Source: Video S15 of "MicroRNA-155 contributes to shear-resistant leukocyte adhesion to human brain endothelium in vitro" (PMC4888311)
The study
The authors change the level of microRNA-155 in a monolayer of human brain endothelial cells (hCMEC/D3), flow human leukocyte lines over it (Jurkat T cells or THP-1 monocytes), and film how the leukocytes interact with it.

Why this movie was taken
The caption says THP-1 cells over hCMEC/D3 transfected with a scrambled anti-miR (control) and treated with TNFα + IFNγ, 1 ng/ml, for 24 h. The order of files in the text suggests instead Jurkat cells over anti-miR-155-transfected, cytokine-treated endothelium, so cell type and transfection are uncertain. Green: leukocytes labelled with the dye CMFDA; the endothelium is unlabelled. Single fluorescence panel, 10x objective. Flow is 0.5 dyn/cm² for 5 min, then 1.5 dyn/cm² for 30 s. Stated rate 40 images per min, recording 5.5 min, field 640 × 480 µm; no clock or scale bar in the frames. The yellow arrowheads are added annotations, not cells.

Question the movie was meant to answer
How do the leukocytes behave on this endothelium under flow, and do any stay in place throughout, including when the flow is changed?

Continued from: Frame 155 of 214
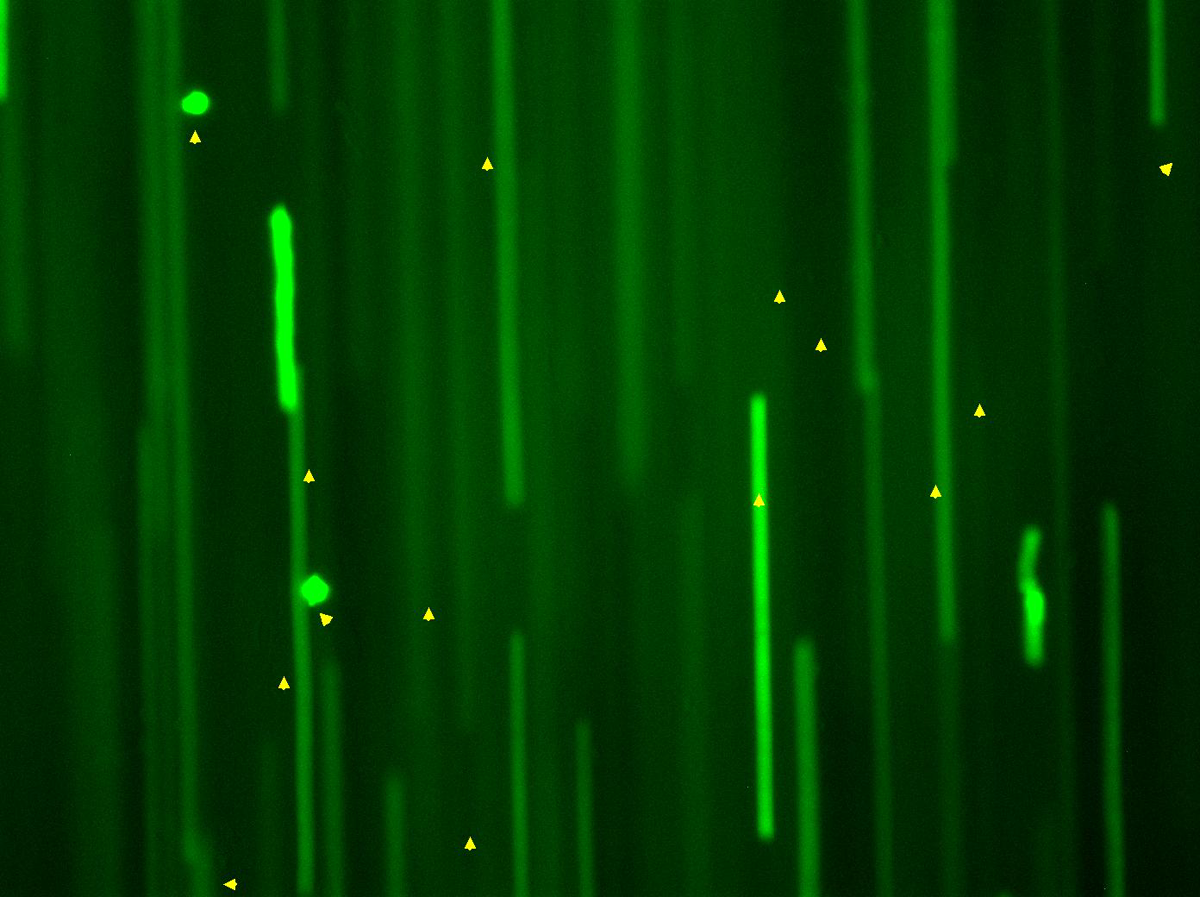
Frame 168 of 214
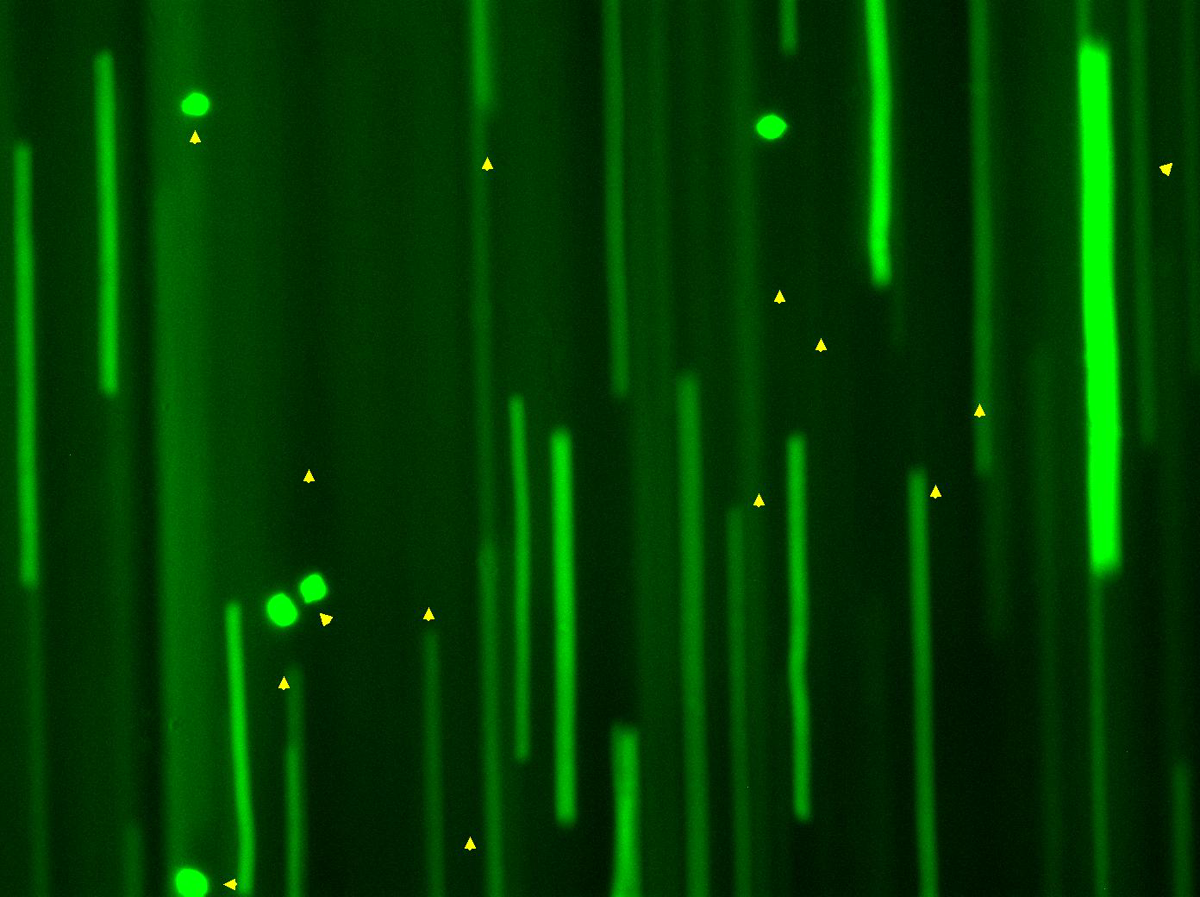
The endothelium is catching leukocytes faster: three more settle within about 20 s at the stated rate, making five held cells under the same low shear. The cell that left an even 105 µm smear probably stopped first, about 100 µm farther down the same lane within 3 s, almost touching the second captured cell. I had rated its bonds as uncertain; it now looks the likelier to bind, while the crooked-smear cell has gone. Contact with the held cell may have helped slow it.

Arrest here looks like gradual braking, at different rates. The cell beside the second one slows to a creep of about 0.3 µm/s, covering some 6 µm over the rest of the interval. Another, near the upstream edge, slips about 9 µm in 4.5 s, roughly 2 µm/s, and then scarcely moves. Such slip suggests bonds breaking and re-forming, probably before integrins such as VLA-4 secure the cell. The third newcomer, at the downstream edge, moves only 1–2 µm. The first cell has held for nearly a minute without visible spreading. Most neighbours still stream past, so capture remains selective, and the higher shear has yet to test these bonds.

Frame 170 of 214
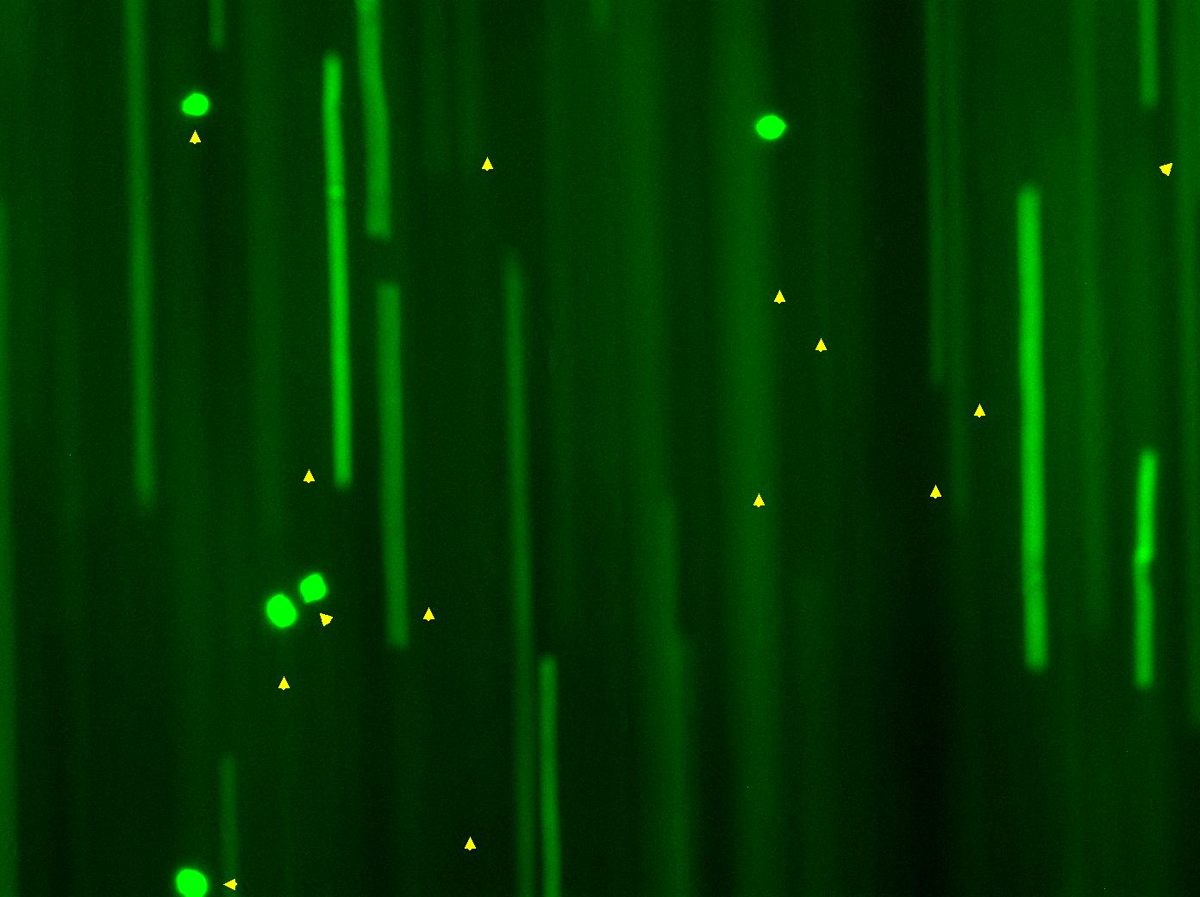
All five captured leukocytes hold, and the endothelium gains no new ones over these 3 s or so at the stated rate. The newcomer near the upstream edge, which earlier slipped at roughly 2 µm/s, has now kept its place for about 7 s. The one touching the second captured cell still creeps, but by less than 0.5 µm here. That suggests they are passing from slipping to arrest, probably as enough integrin bonds such as VLA-4 with VCAM-1 accumulate to balance the drag, though a pause is still possible. All remain compact, without visible spreading.

The passing cells show that contact need not end in capture. One now leaves a smear of about 125 µm with a kink partway, roughly half the length of its brightest neighbour's, so it probably snagged briefly or brushed uneven endothelium. Just before, two side-by-side bright tracks about 170 µm long suggest a pair of leukocytes travelling together; they left without stopping. Shear still appears low, so the bonds remain untested.

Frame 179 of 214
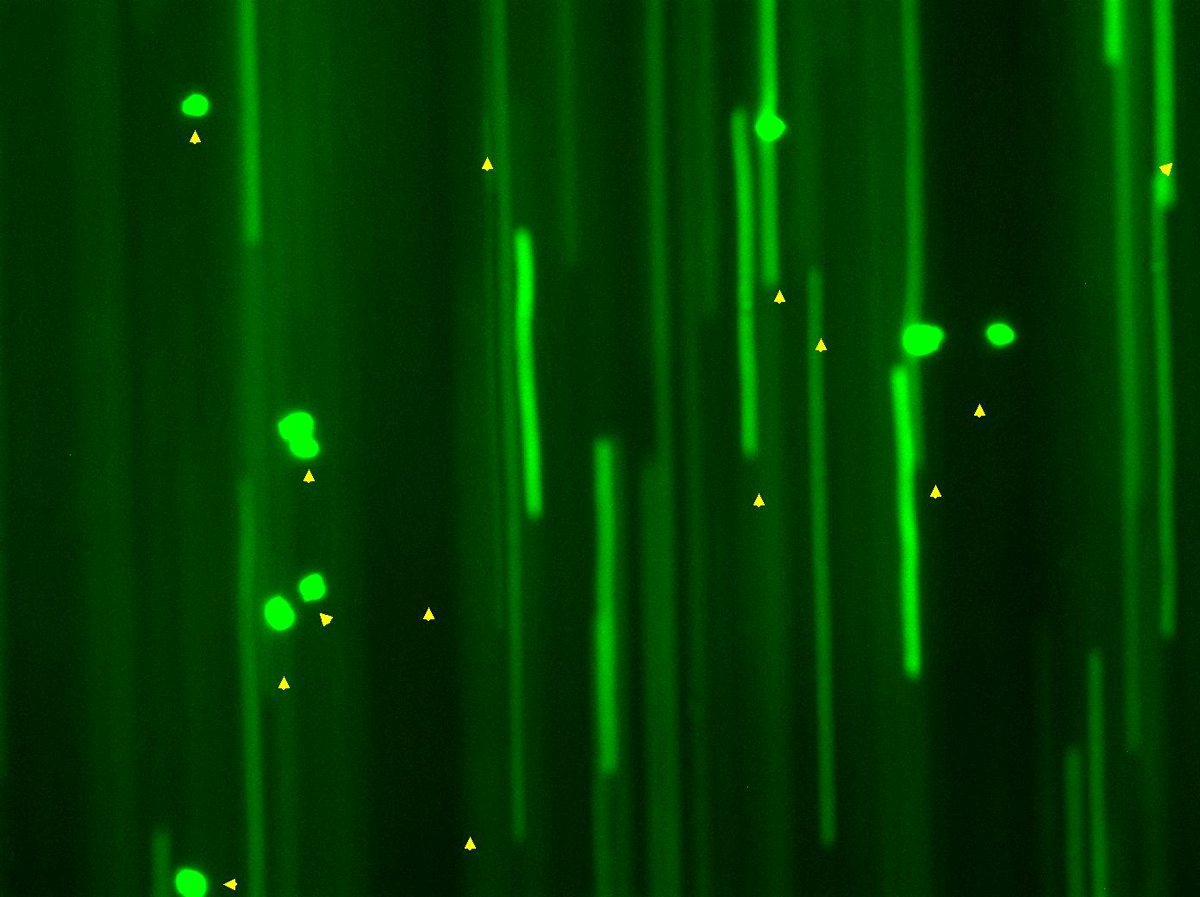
The endothelium is now catching leukocytes in groups as well as singly, and rolling looks clearer than before. Within about 13 s at the stated rate, two cells appear already touching, upstream of the older pair. They move about 14 µm in the first 1.5 s, slip another 3–4 µm, then hold for roughly 4 s. They probably arrived as an aggregate, rolling at about 9 µm/s before more bonds shared the drag.

A second bulky body, perhaps another doublet, leaves a smear of about 50 µm and pauses for a frame. It then moves about 42 µm in 1.5 s and only 8 µm in the next 1.5 s. Slowing from about 28 to 5 µm/s, it is likely rolling or tethering in steps, as selectin or VLA-4 bonds break and re-form. It has not yet stopped. A single cell has also just appeared nearby, so its arrest is unproven.

The five earlier cells stay in place and remain compact. A passing leukocyte's track crosses one without dislodging it, though it may have passed above. The higher-shear test has yet to come.

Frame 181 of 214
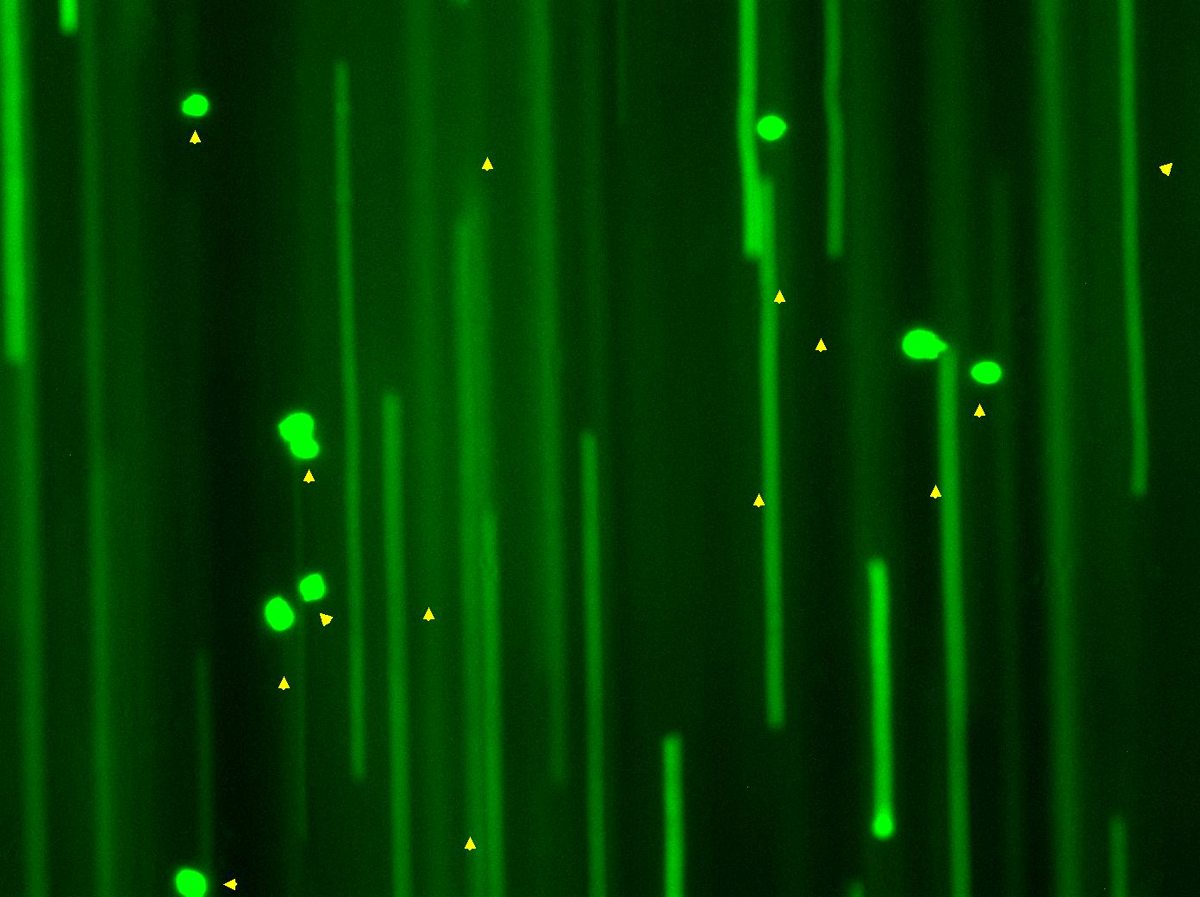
The endothelium is slowing one leukocyte by rolling or stepwise tethering while a neighbour settles toward arrest. The single cell whose arrest I called unproven has not stopped. Over about 3 s at the stated rate it moves roughly 8 µm downstream, then 13 µm, drifting sideways by several micrometres toward a marked site. At about 5–9 µm/s it is far slower than the stream, so short-lived bonds, perhaps VLA-4 with VCAM-1, are probably breaking and re-forming; uneven grip could cause the sideways drift.

The bulky body beside it slips only 2–3 µm, mostly at first, so its stop looks firmer. A small point now projects from its side, perhaps a partner cell turning rather than true spreading.

Farther downstream, another cell ends a smear of about 140 µm in a bright knot. It probably braked sharply during the exposure, but whether it stays is unknown. The five earlier cells and the touching pair stay in place, still under apparently low shear.

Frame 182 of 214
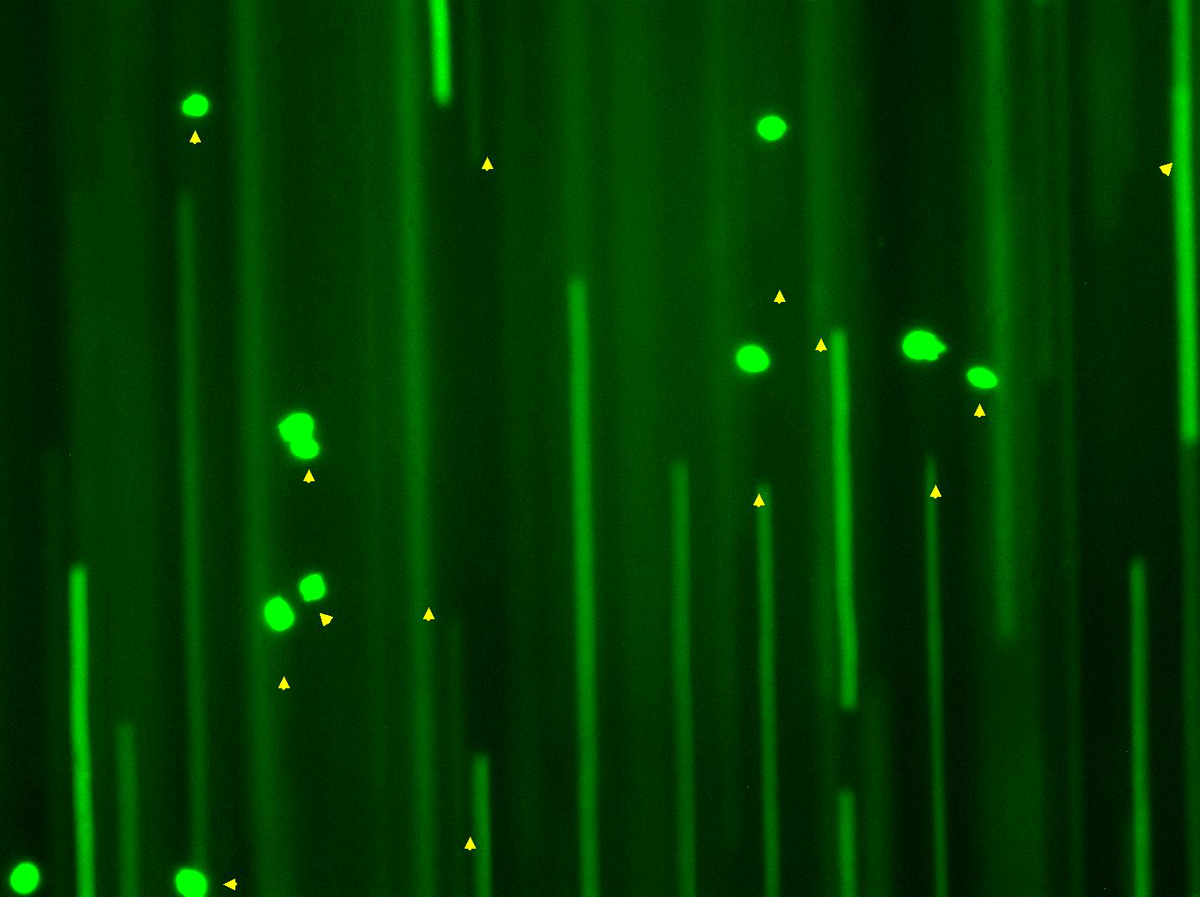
The endothelium has stopped two more leukocytes, while the cell that was rolling nearby brakes further. Over about 1.5 s at the stated rate, that cell advances only about 4 µm, or 2–3 µm/s, less than half its earlier pace. More bonds probably now share the drag, perhaps VLA-4 with VCAM-1, but it has not yet held one position.

Two compact cells appear without smears, so each slowed sharply before this exposure. One lies about 55 µm downstream of the bright track beside an already held cell, in the same lane. If it is the same leukocyte, it averaged roughly 35–40 µm/s before stopping. The other, at the downstream edge, fits the lane of a faster cell about 275 µm upstream. Neither sits directly beside a mark, and both stops may be temporary.

The cell that ended its smear in a bright knot has gone, so its braking did not become arrest. The five earlier cells, touching pair and bulky body stay in place.

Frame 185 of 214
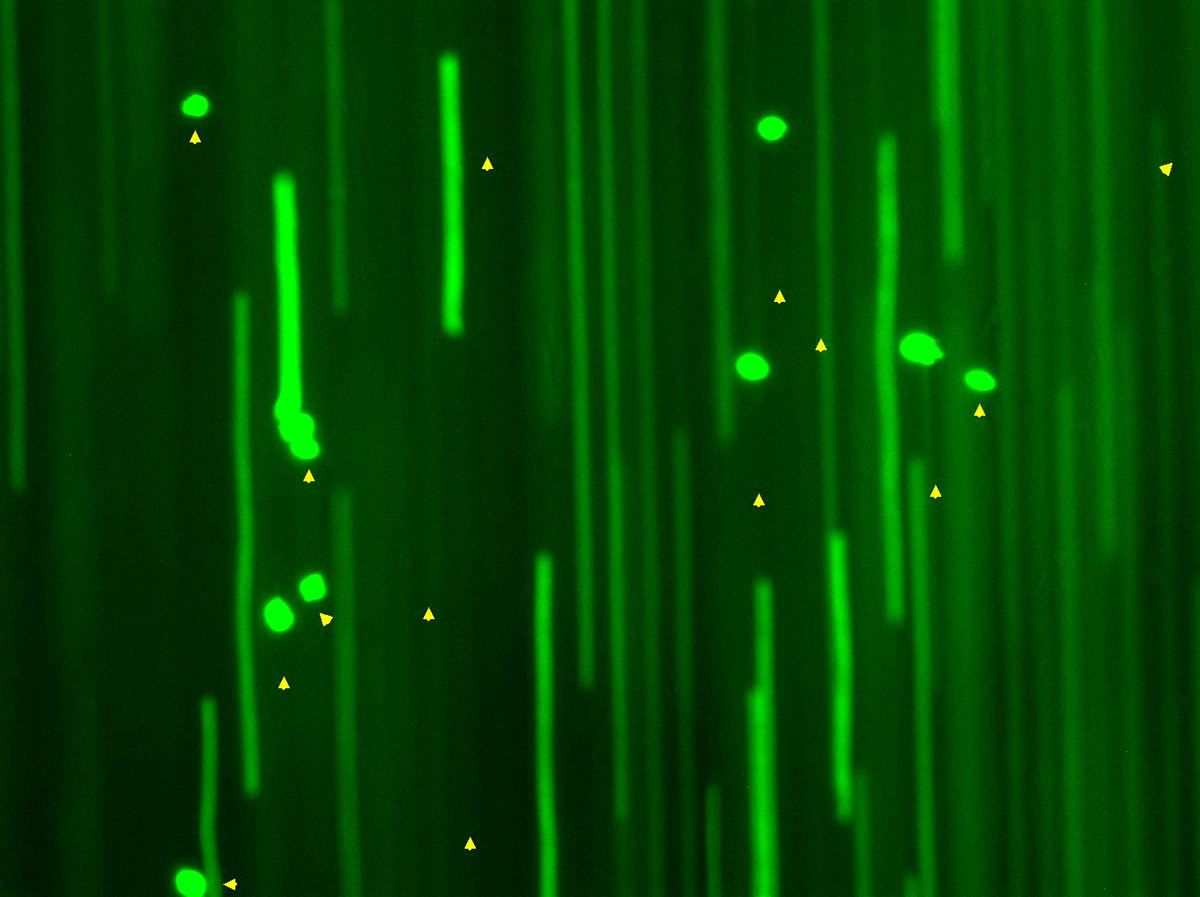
The endothelium is securing some leukocytes while losing or still slipping others, so braking does not always become firm arrest. The stopped cell at the downstream edge is gone within about 1.5 s at the stated rate, so the previous note's "stop" there was only a brief pause. The other newcomer creeps about 4–5 µm in 4.5 s, near 1 µm/s: it is rolling very slowly and has not arrested. The former roller beside the marked site now moves below about 0.5 µm/s, as expected if more integrin bonds share the drag. The bulky body slips about 2 µm and its point shifts slightly, fitting a turn better than spreading.

Another leukocyte ends a 125 µm track in a knot against the touching pair. It probably dwelt there, obstructed by the held cells or bound to them; in other systems PSGL-1 and L-selectin support such secondary capture. Its retention is untested.

The five oldest cells hold, and nothing yet indicates raised shear.

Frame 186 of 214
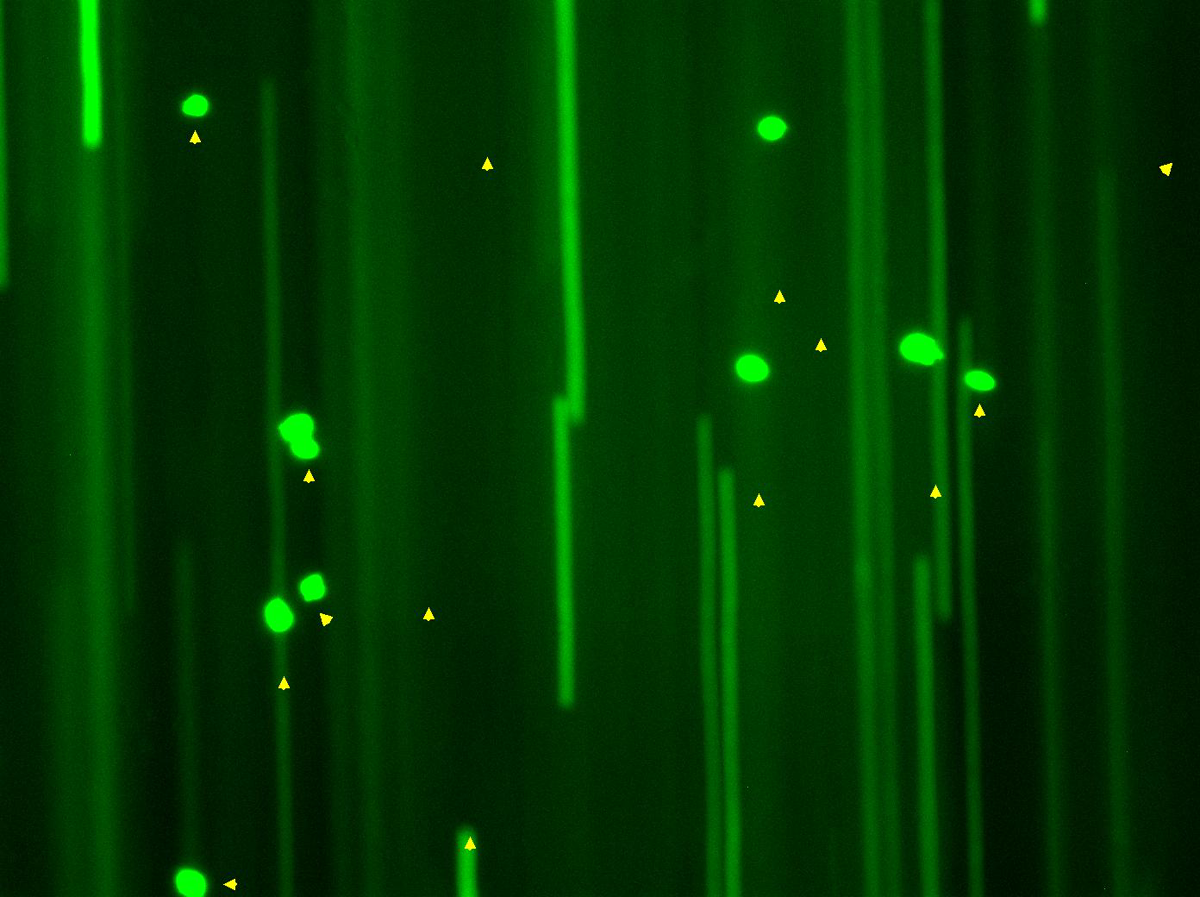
The endothelium keeps its captured leukocytes but loses the one that had run into the touching pair, so this contact did not become secondary capture. About 1.5 s later at the stated rate, that cell is gone while both members of the pair remain in place. With no compact body farther along its lane, it probably left the field, about 250 µm downstream, at 165 µm/s or more on average, which is close to stream speed. The held cells probably blocked it briefly. Any PSGL-1 and L-selectin bonds were too few or too short-lived to keep it.

The newcomer still creeps about 1 µm, little slower than before, so its bonds are probably still turning over. The former roller does not visibly shift and is probably nearing arrest as more integrin bonds share the drag, though 1.5 s is too short to exclude a pause. The bulky body keeps its point and the oldest cells stay compact, without spreading. Other leukocytes still stream past uncaptured, with no clear sign of raised shear.

